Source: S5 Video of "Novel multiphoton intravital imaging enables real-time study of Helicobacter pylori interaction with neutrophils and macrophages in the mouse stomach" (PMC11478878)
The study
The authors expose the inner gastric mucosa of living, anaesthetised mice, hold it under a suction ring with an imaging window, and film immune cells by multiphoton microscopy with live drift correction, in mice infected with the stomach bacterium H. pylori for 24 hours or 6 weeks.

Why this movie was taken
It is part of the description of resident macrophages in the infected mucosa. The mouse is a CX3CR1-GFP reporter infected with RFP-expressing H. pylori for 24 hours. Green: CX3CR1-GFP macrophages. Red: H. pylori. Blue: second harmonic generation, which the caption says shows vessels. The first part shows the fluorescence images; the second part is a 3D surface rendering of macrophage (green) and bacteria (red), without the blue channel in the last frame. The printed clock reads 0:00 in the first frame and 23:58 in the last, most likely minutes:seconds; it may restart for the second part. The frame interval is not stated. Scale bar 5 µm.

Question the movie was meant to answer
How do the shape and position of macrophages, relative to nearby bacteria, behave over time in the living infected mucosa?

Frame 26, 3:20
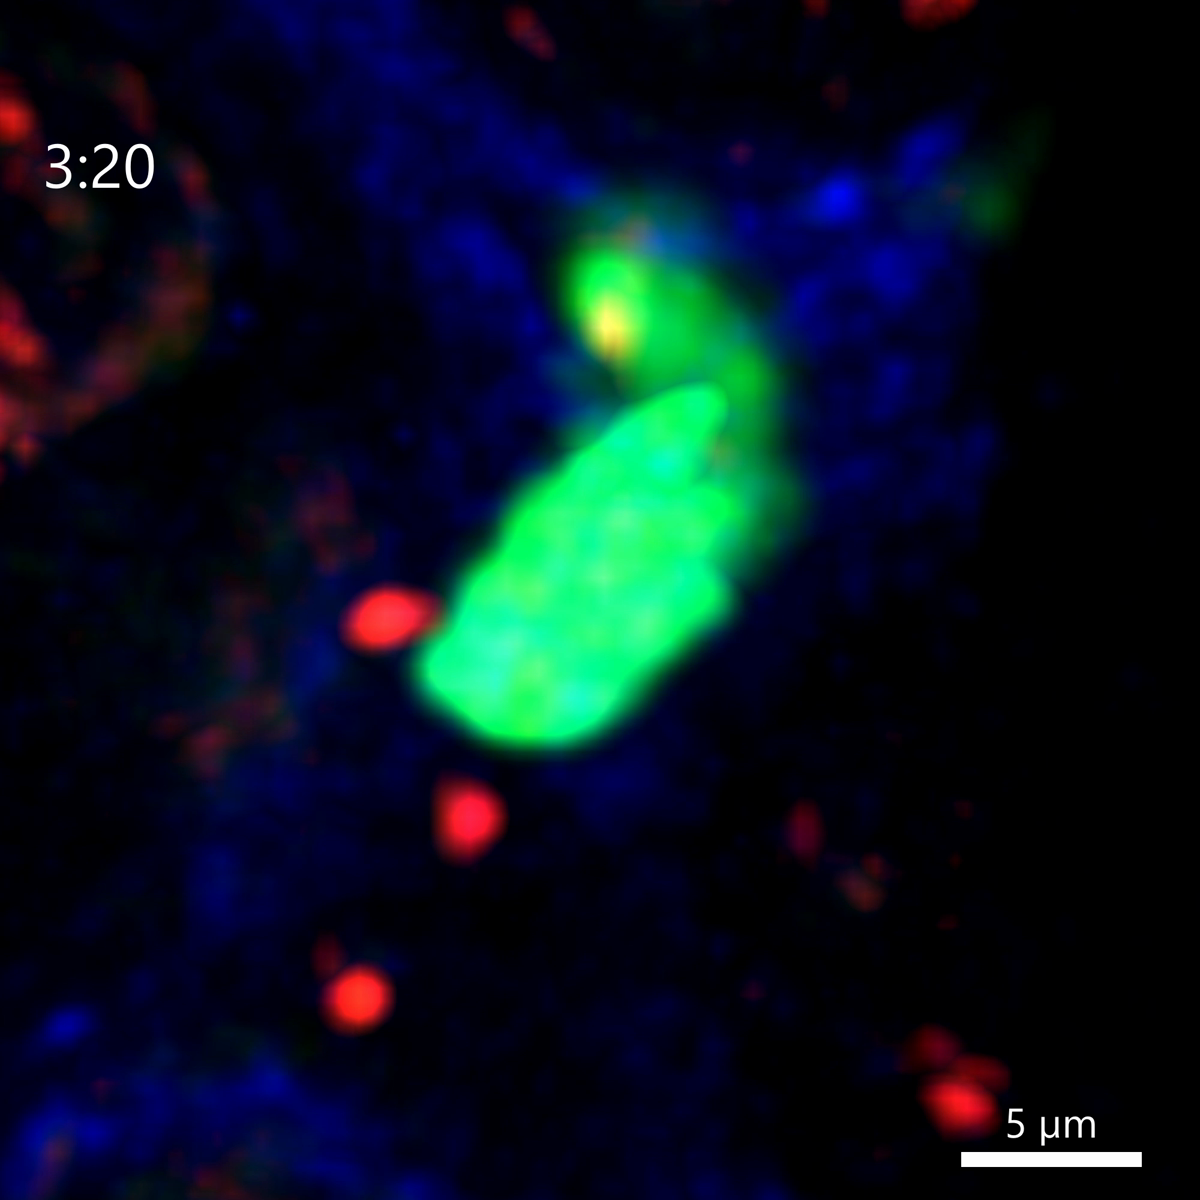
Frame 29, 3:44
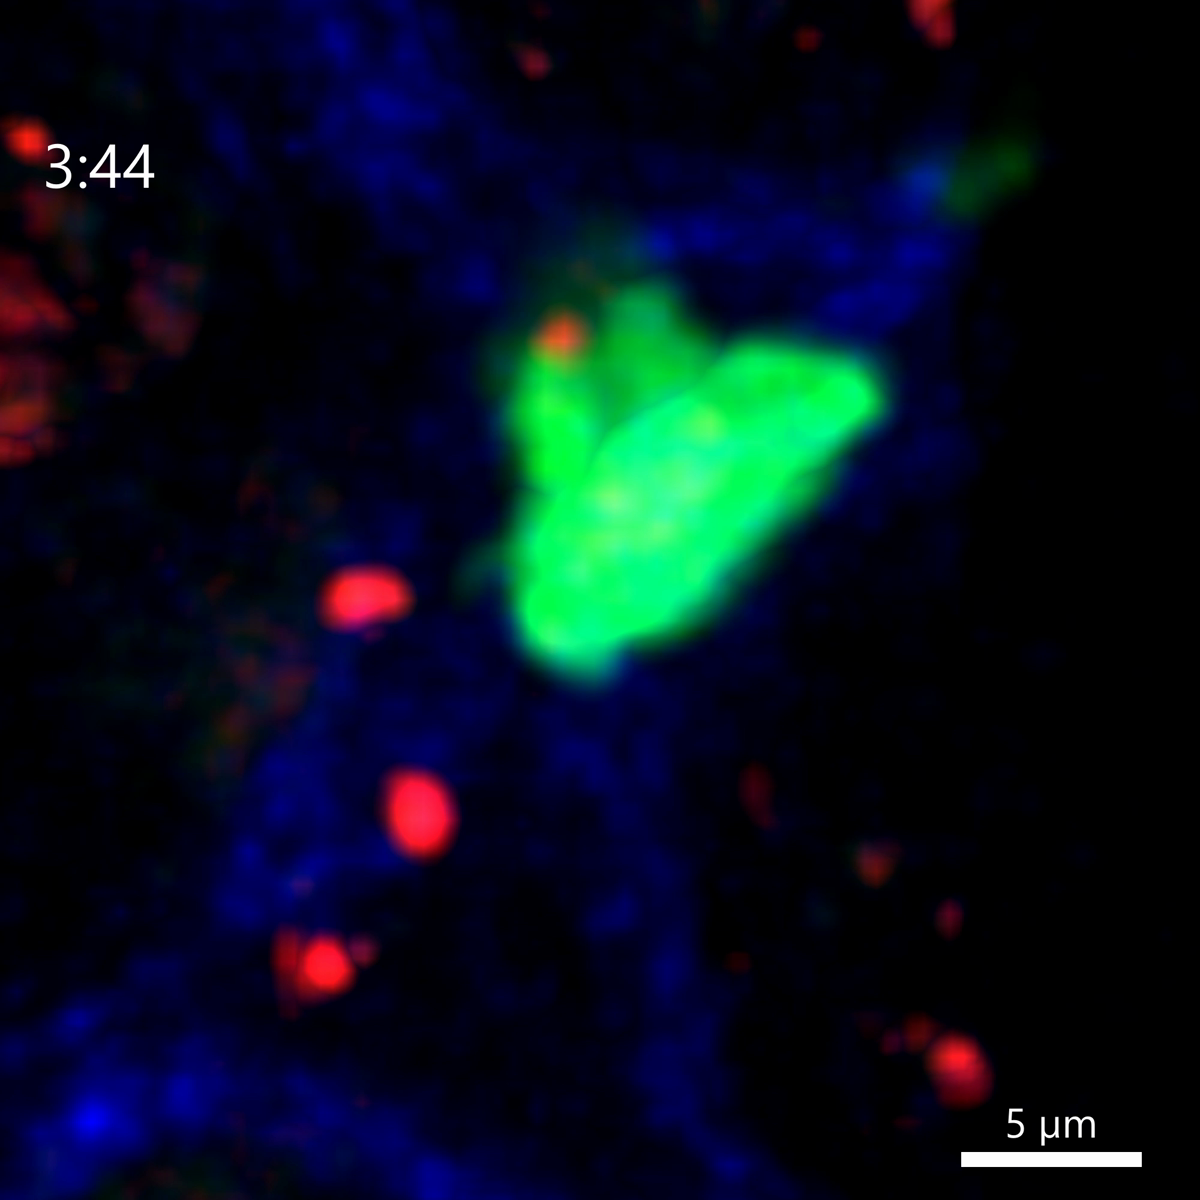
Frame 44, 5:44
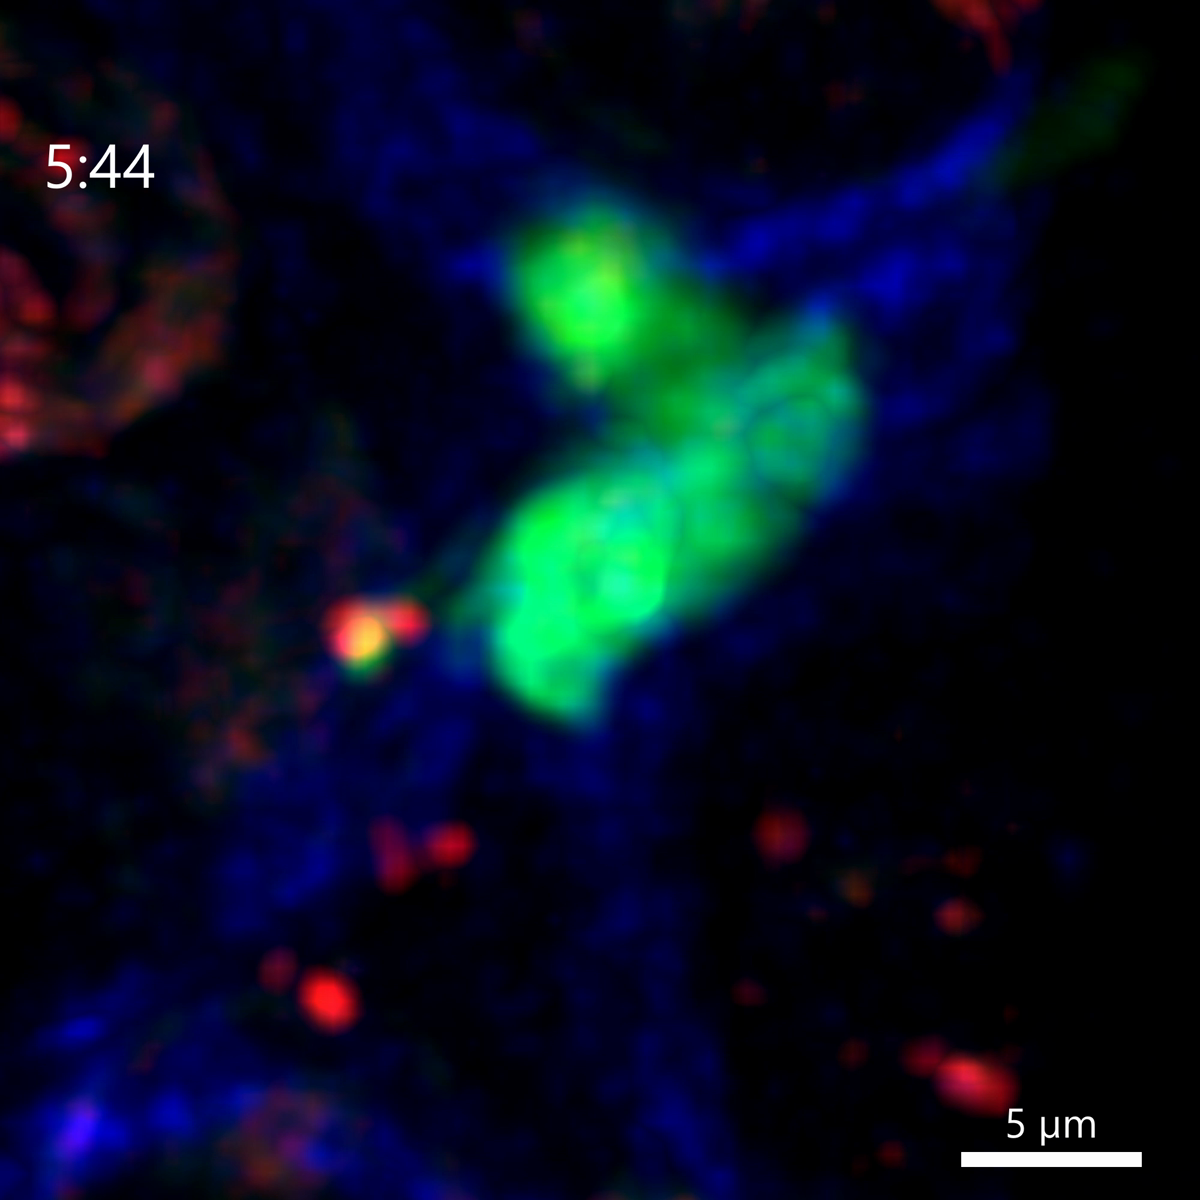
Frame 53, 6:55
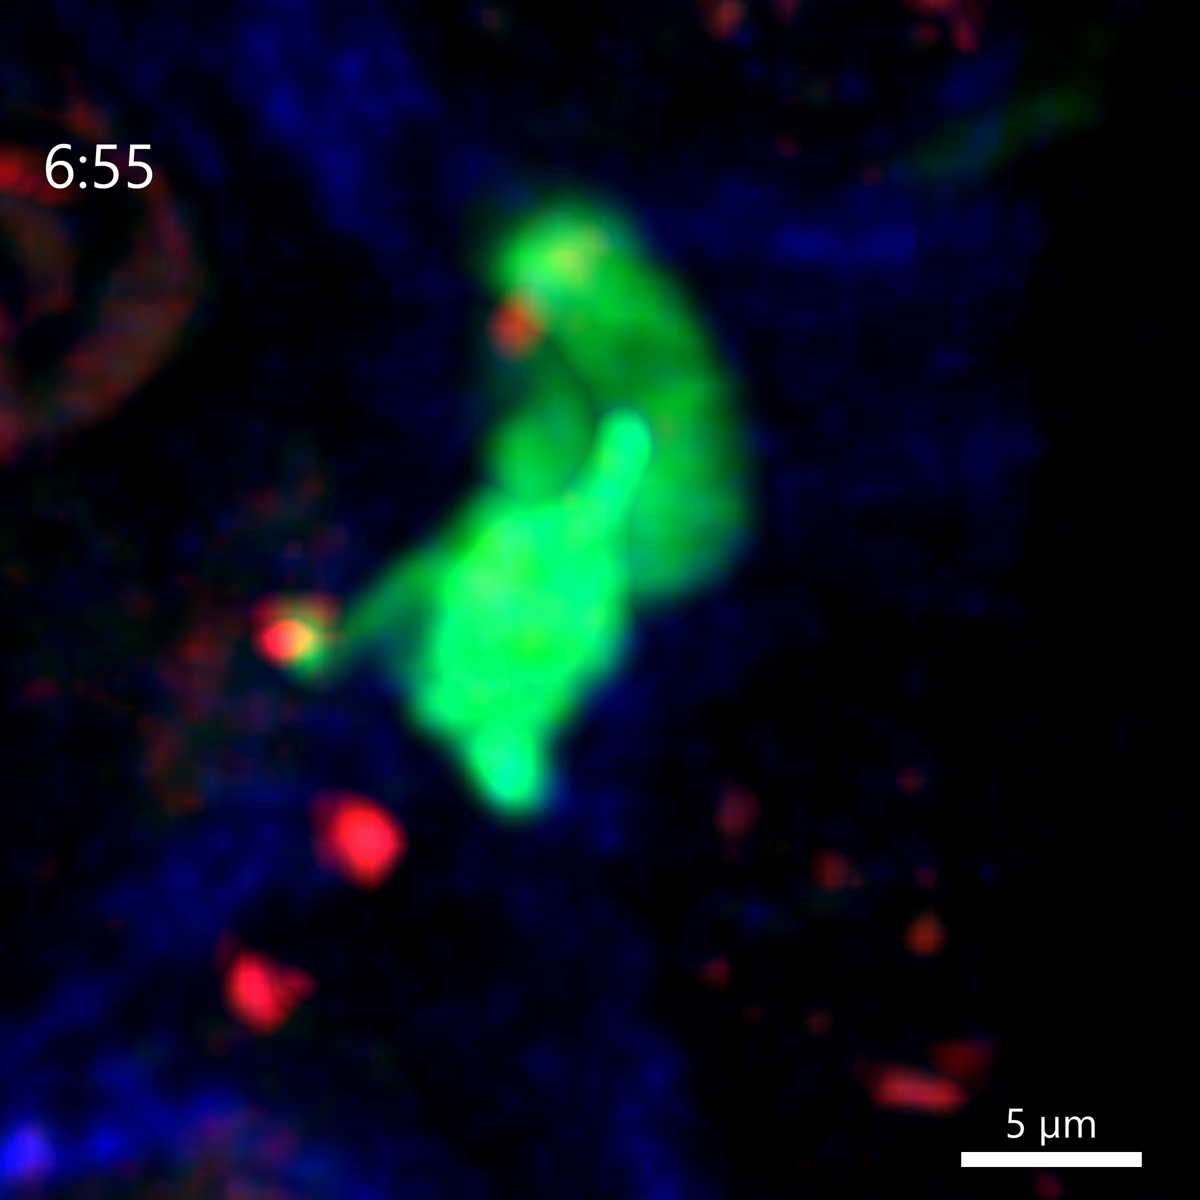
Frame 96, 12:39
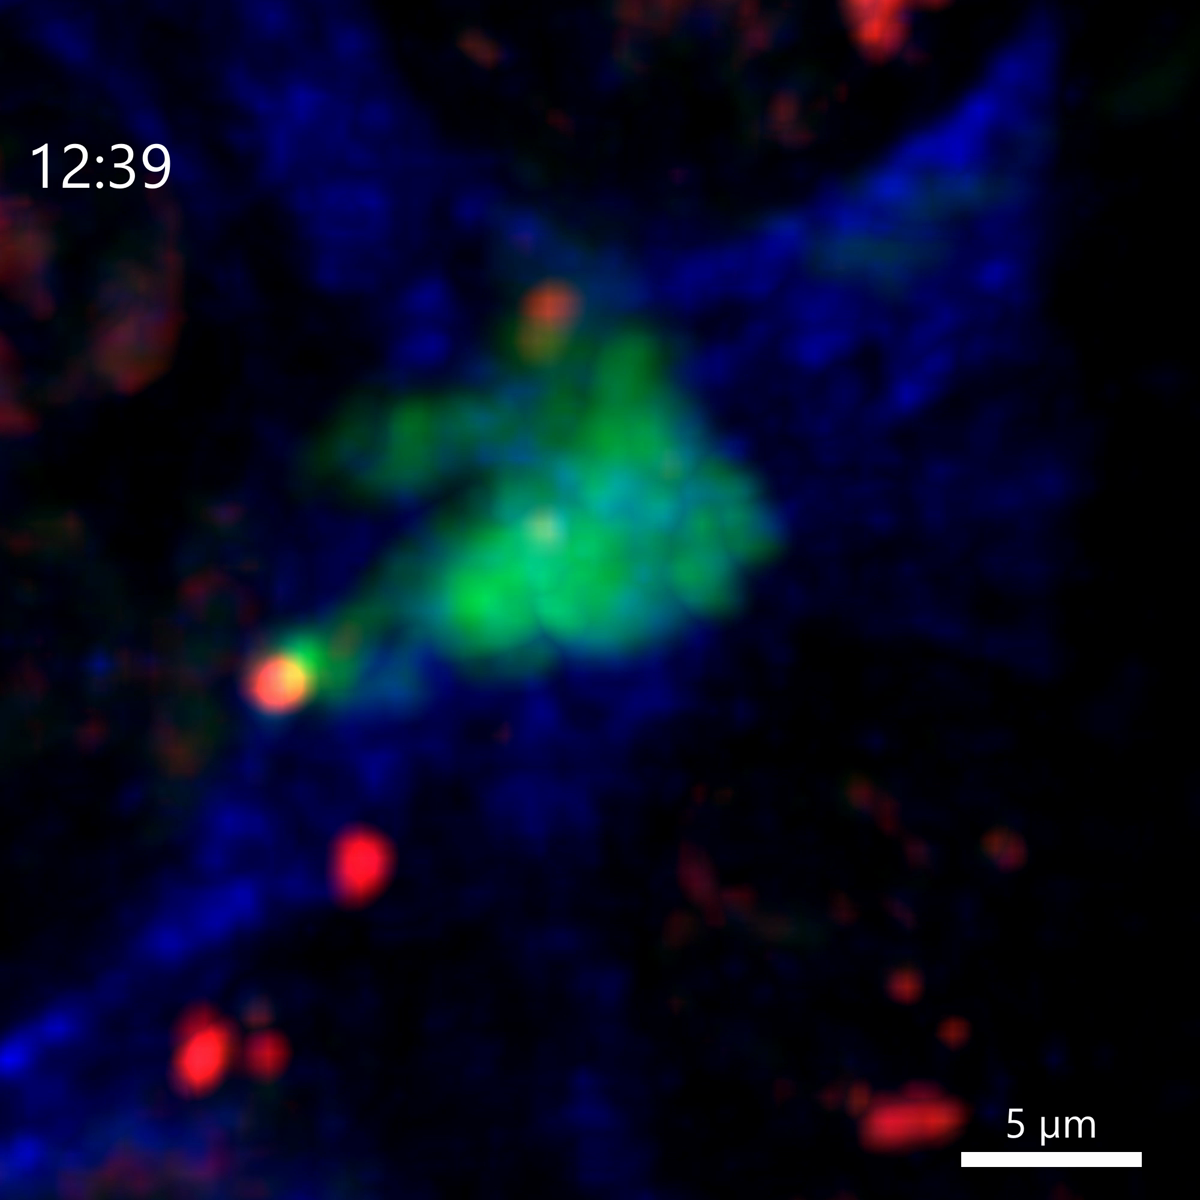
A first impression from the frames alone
A broad touch seems to leave a tether that holds the bacterium for about 9 minutes without visible uptake. Seen: a broad front meets the flank RFP body at 3:20 and has drawn back by 3:44, leaving a faint GFP wisp in the gap. By 5:28 a line ends in a GFP spot brighter than the line itself. GFP stays beside the body until about 14:15, while the process varies from thread to split strands (8:45) to a flared arm (13:04). Known: phagocytosis of a recognised bacterium usually finishes within minutes of a cup forming. Inference: the link may start as a retraction tether left by an adhesive touch and later fill with cytoplasm, rather than as a newly extended filopodium. Prolonged holding without closure could mean stalled phagocytosis, bacterial resistance or deliberate surface sampling. It could also be a target that is stuck in matrix and cannot be pulled in.

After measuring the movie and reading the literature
Macrophage arm stays beside one bacterium, then withdraws
In one infected mouse stomach, one macrophage appears to grow a thin arm to one red body taken to be H. pylori, stays beside it for about nine minutes without visibly pulling or swallowing it, and then withdraws.

Macrophages often reach out to particles before swallowing them. The question is whether this gastric macrophage touched a bacterium, left a tether on withdrawal, and held on for about nine minutes without uptake. Everything here rests on one cell, one target and one long contact. Membrane contact, 3D wrapping and bacterial identity cannot be tested from projections with z-steps of 2-3 um, and no inert particle was filmed.

The raw part contains 59 distinct images about 24 s apart. At 3:20 the broad front abuts red body A in projection; one time point later it is 2.75 um away. A stub remains on the cell edge but ends before A. Over three further images, 3:44 to 4:32, the gap holds almost no displayed green; a weak link appears at 4:56 and a bright tip at 5:20. The simplest reading is a new process growing out. Body B was also touched by a broad front, at the start, and gained no thread. The display is clipped to black, so a very thin tether is not excluded.

The long contact is real in the pixels. Bleed-corrected green lies beside A at 23 of 23 time points from 5:20 to about 14:15 and beside B at 0 of 23, whatever the bleed coefficient; the last point is borderline. At 14 of 15 testable points A was greener than about 93-98% of places equally far from the cell. B lies farther away, so this does not show that A was chosen over B. The green usually covers half the outline or less, nearly wraps it once at about 7:40, and opens again. A keeps its spacing from B to within about half a micrometre, so it is not visibly pulled. The process then shortens, leaving A behind.

Green reappears beside A after 21 minutes, but so much of the surroundings is equally green by then that a targeted return is not established. The rendering loses the process at two time points when raw green is present, so its thread, split and flared shapes should not be taken literally. No other opened movie can test the event.

The paper shows this contact over ten minutes in Fig 4A as a cytoplasmic extension; the passages read do not discuss non-uptake or release. In culture, macrophage filopodia hold E. coli for up to 40 minutes without displacing it, and some contacts break before uptake. What is left is a single in vivo gastric example of known behaviour. The hold without visible uptake is supported in projection; the tether origin is not, and the cause of non-uptake is untested.

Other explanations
1. Retraction tether from the 3:20 touch, later filled with cytoplasm (first reader), about 15%. For: touch, then wisp on the same side, then arm. Against: 3 of 3 near-zero gap time points; no tether after the touch on B. A sub-clip thread is not excluded.
2. Projection overlap at different depths, about 20%. For: 2-3 um z-steps. Against: 23 of 23 time points while tissue jitters, 14 of 15 above chance, and the rendering places process and body together in most of that interval.
3. Stalled or failed phagocytic cup, a sub-case of the main reading, about 20%. For: 270-degree arc and 65% overlap at frame 59. Against: one time point, blur, no membrane or actin marker.
4. Target stuck in matrix or tissue. Compatible with fixed A-B spacing; cannot be separated from 3.
5. Red body is debris or autofluorescence. Not excluded; bodies are about 2 um and often double from motion during a scan.
6. Bleed-through. Rejected: B shows none at 0 of 23, with three bleed coefficients.

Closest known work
Nearest: PMC3791455 (opened). Cultured macrophage filopodia hold E. coli for up to 40 min, 15 of 25 contacts lasted at least 16 min, a filopodium alone never displaced bacteria, and some contacts broke before uptake. Same: long hold, no displacement, release. Left as new: one example in living stomach with H. pylori.
PMC11478878 (source; passages and Fig 4 opened): same cell and contact; does not discuss non-uptake or release in passages read.
PMC6032007 (opened): transfected cells bearing a fish receptor tether beads on protrusions, with stalled cups and frequent non-engulfment. Differs: beads, cell line.
PMC5938291 (opened): CX3CR1-GFP islet macrophages constantly extend and retract filopodia and capture particles. Differs: explanted islets, no bacteria.
PMC5882300 (opened): no matching words on extensions.
Other searches: titles and abstract openings only, nothing with this live event.

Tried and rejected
Bleed-through: rejected with body B and three coefficients. Pulling: none beyond jitter. Broad touch as sufficient cause of a thread: 1 of 2 touches left none. Bleaching as cause of release: arm still visible at frame 111, short of A. Targeted return after 21 min: dropped as a claim, because equal-distance positions were as green in 23-50% of cases. Choice of A over B: dropped, because B is farther away. Rendering as evidence of shape: it loses the process twice. A red threshold of 110 split A at some points, so tracking was repeated lower; frame 124 was lost in the tracking.

